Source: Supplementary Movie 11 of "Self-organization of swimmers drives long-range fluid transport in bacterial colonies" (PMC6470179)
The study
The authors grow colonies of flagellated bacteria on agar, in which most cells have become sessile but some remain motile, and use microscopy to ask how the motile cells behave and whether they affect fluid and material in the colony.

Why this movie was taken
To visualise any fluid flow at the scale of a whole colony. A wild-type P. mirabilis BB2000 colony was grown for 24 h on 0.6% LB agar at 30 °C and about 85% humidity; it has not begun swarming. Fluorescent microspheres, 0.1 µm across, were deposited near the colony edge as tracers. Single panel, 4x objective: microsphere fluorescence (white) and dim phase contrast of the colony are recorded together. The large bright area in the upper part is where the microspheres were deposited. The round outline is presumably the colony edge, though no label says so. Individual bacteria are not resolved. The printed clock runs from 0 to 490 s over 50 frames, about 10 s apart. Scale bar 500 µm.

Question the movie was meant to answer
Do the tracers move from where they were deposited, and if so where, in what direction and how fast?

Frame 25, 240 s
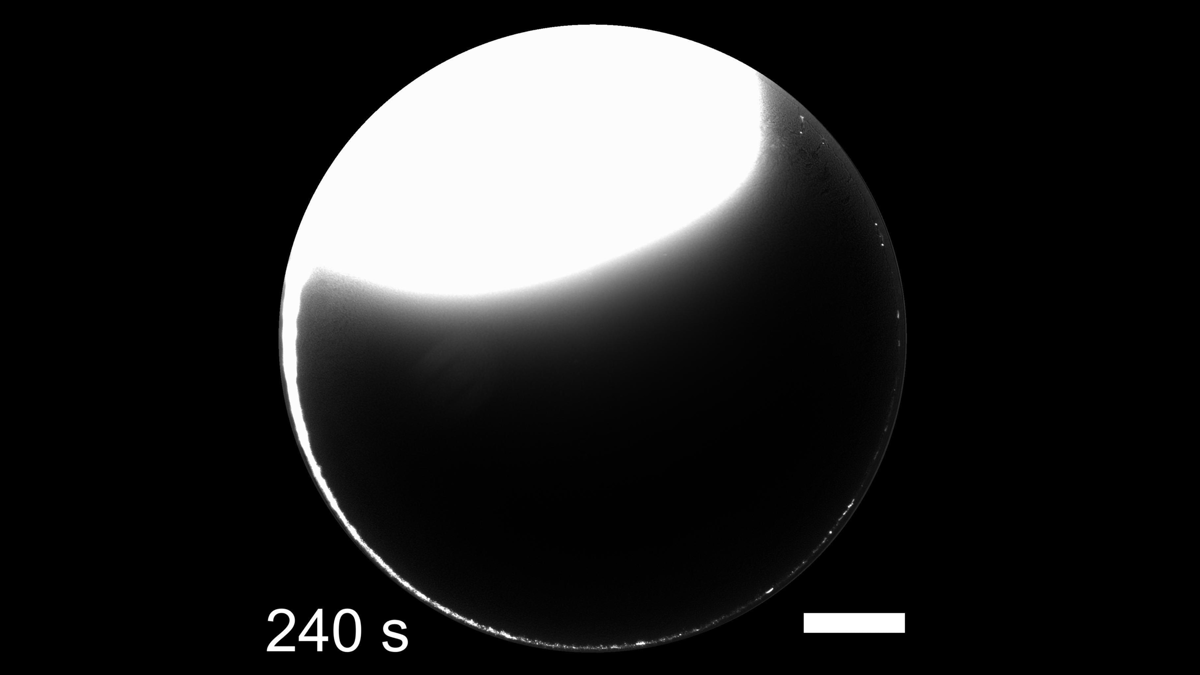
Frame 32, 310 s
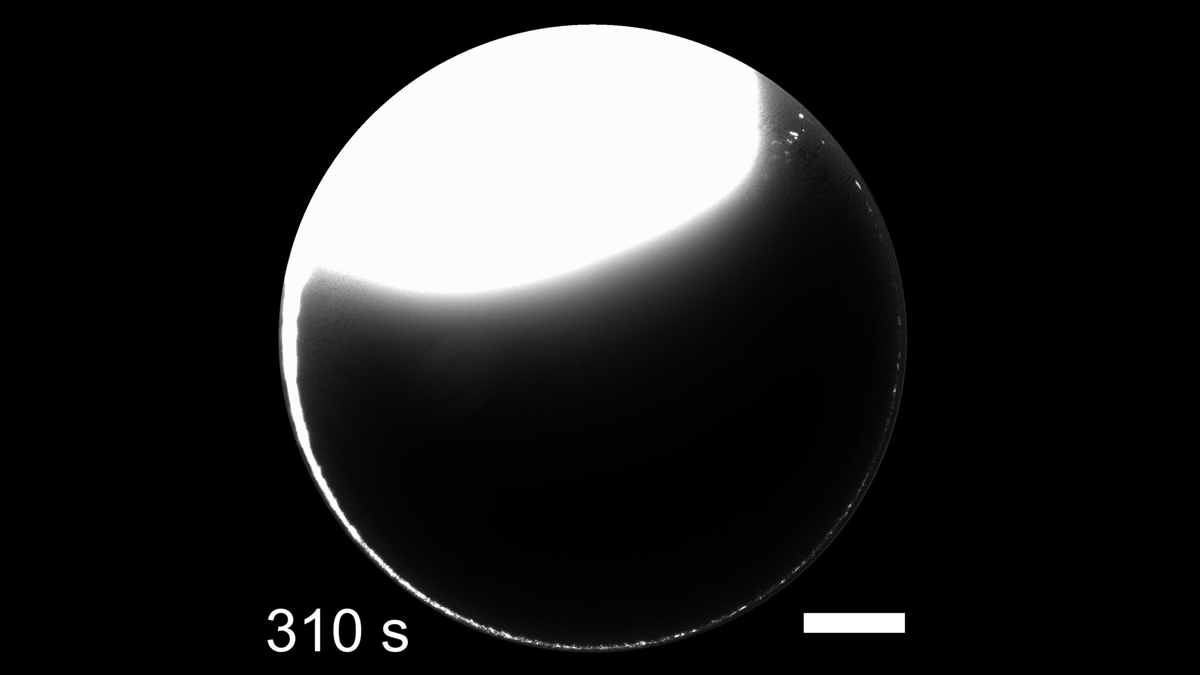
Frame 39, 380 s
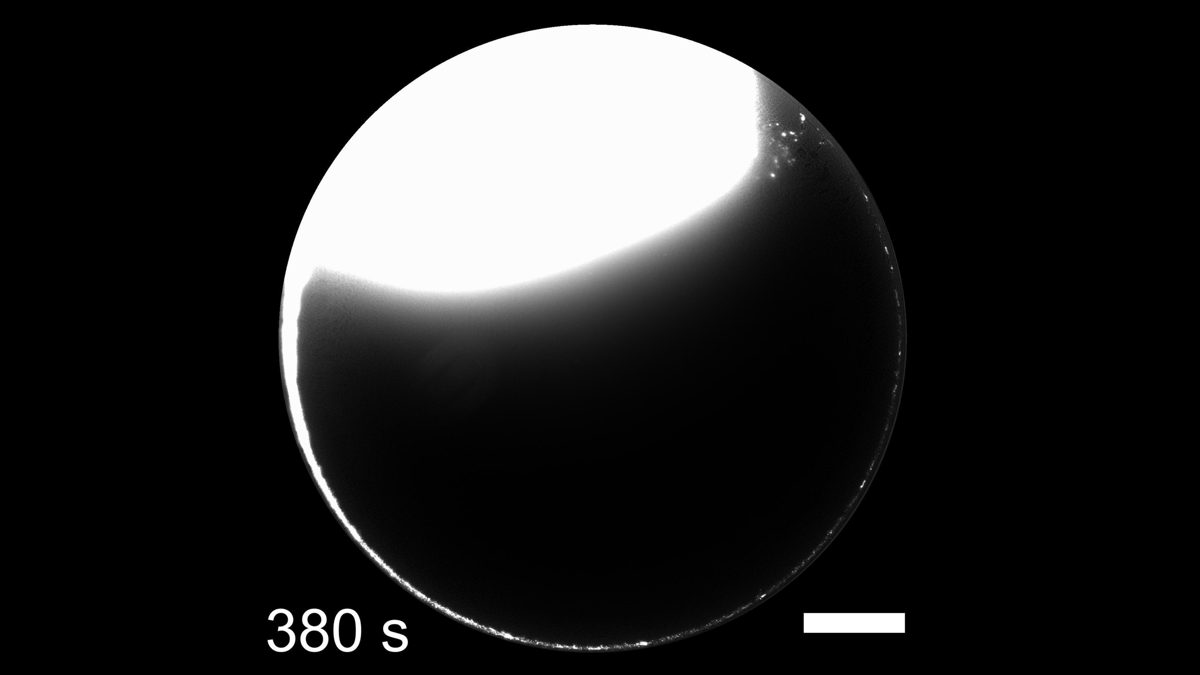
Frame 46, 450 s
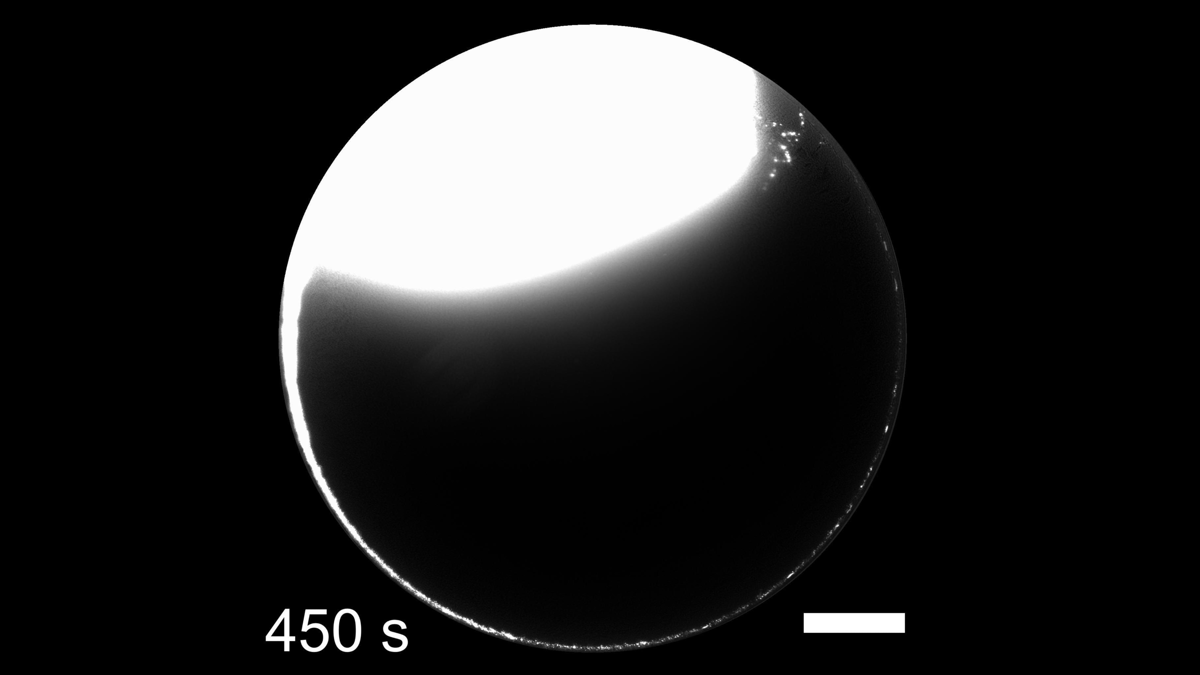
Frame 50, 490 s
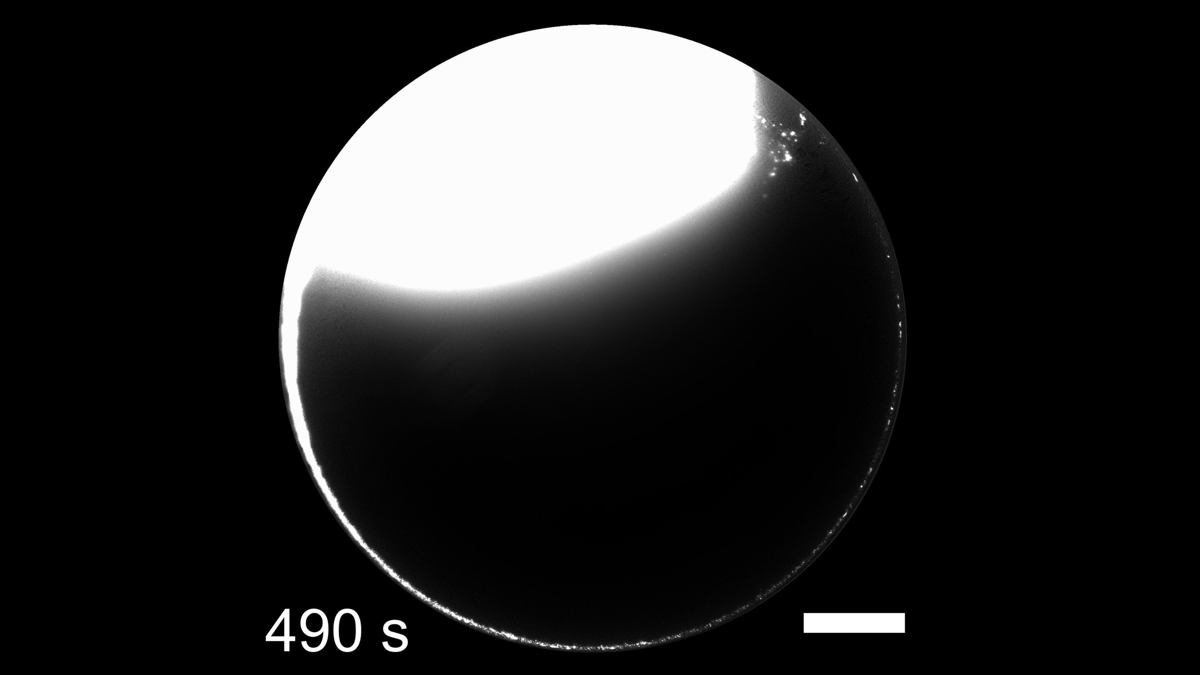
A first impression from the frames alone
A crease present from the start captures the rim current and turns it into the colony. After travelling the lane, specks leave the edge along a crease visible before any tracer arrived. They build up a cluster that extends several hundred micrometres inward, and none is seen continuing along the rim beyond the mouth. Elsewhere the interior shows no stream. Small surface defects may therefore decide where rim-borne material (nutrients, signals, vesicles, cells) enters the sessile mass. It is unclear whether cells inside the crease pump the fluid or the lane simply empties into it.

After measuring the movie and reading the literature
Rim stream turns into a crack and stops
Beads carried around the edge of one bacterial colony turn into a crack that was already there and pile up inside, and none is seen going on along the edge; the paper already reports inward transport through such cracks, and whether this crack itself stops the stream is untested.

The missing test comes first: nothing here shows that the crack causes the stream to end. That would need the deposit placed far from the crack, or the same edge without it.

What is seen is clear. Motile cells at the colony edge drive a narrow counter-clockwise lane, in which beads travel at about 30 um/s, as the paper states. A hooked crease is visible before any bead arrives. In frame 19 beads sit 34-56 um from the edge; in the next four frames the leading group is at 130, 155, 196 and 210 um, along the hook. Beads then pile up, reaching 340-380 um by frames 38-39.

Past the mouth, moving tracer appears in 0 of 31 late frames, against 11-19 of 31 in each of seven upstream windows. Streaks pasted into the glare were recovered 276 of 306 times. A simpler subtraction was ambiguous there; the signal it raised does not move. The test covers about 150 um, so the fate of the stream further on is unknown.

One of nine detected creases fills. The other eight start deeper and may not join the lane, and the count changes with detector threshold. So "small surface defects decide" goes too far: this is one crack in one colony.

Movie 12, one of one opened, repeats the inward turn, with little tracer 70 um past the reference point, though 20-40 um past it tracer is substantial. Dextran stills show the opposite of full capture: the stream passes several spurs and continues.

The source paper already reports beads entering the sessile interior through crack-like conduits, with a suggested nutrient role and presumed pumping by cells. A reviewer describes beads circulating until they meet a crack. The biological idea is therefore theirs. I did not find the stream's end at a crack, or beads deeper than the reported 200 um cracks. Related channels in E. coli and canals in P. aeruginosa are different systems.

The main rival grew stronger on rechecking. In Fig. 5f, stopping the outer ring locally makes beads pile up and nearly vanish downstream. A rim broken at the mouth, perhaps by the deposit beside it, would look much the same. I therefore put 0.9 on ordinary conduit transport, but only 0.45 on the crack itself ending the stream. Whether cells in the crack pump, or the lane drains into it, cannot be told.

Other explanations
1) Rim ring already broken at the mouth, by the deposited liquid or otherwise, so beads stall and spill into a nearby crease (0.4 as cause or contributor). For: the paper's own Fig. 5f shows that stopping the outer ring locally makes beads pile up and become barely visible downstream; fixed bright material at 46-47.5 deg; in Movie 12 early activity at 25 um depth falls from 6.9 upstream to 4.9 downstream, so no working lane is shown past that junction either, though beads inflate the upstream value. Against: Movie 12 has no deposit in view, yet beads turn in.
2) Cluster shed from the deposit (0.05). Against: depths increase in order from the mouth and the deposit border recedes here. Specks beyond 300 um lie in its halo, so some contribution there is possible.
3) Glare hides moving specks (0.05). Against: checks. Untested beyond about 150 um.
4) Beads sticking to cells (authors' remark): explains stationary spots and part of the build-up, not the inward advance.
5) Fluid continues while beads do not (0.15): fluid is not seen, not excluded.

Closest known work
Nearest: PMC6470179, the source (opened by passages and figures): same cracks, organism, tracer and inward transport. Left as new: the counted absence of moving beads past one crack mouth (0 of 31 frames), 1 of 9 creases filling, and beads to about 350 um.
PMC7490401 (opened by passages): E. coli colony channels take up 200 nm beads and it cites the P. mirabilis conduits; no rim current.
PMC9633063 (opened by passages): P. aeruginosa canals, driven by surface-tension gradient, not flagella.
PMC9208754 (search result only): biofilm channels.

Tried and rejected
Drift or frame jumps: not seen. Glare masking: injection 276/306; the simple subtraction was ambiguous past the mouth, resolved for moving specks by the rolling median. Shedding: rejected for the main cluster by arrival order. Activity map for pumping cells: inconclusive. Crease length beyond 300 um: not claimed. At the stricter detector setting (k=4) the hook itself drops out and 4 other features remain, so the 1-of-9 count depends on threshold. Eight literature searches found no rim current ending at a crack; a limited search.

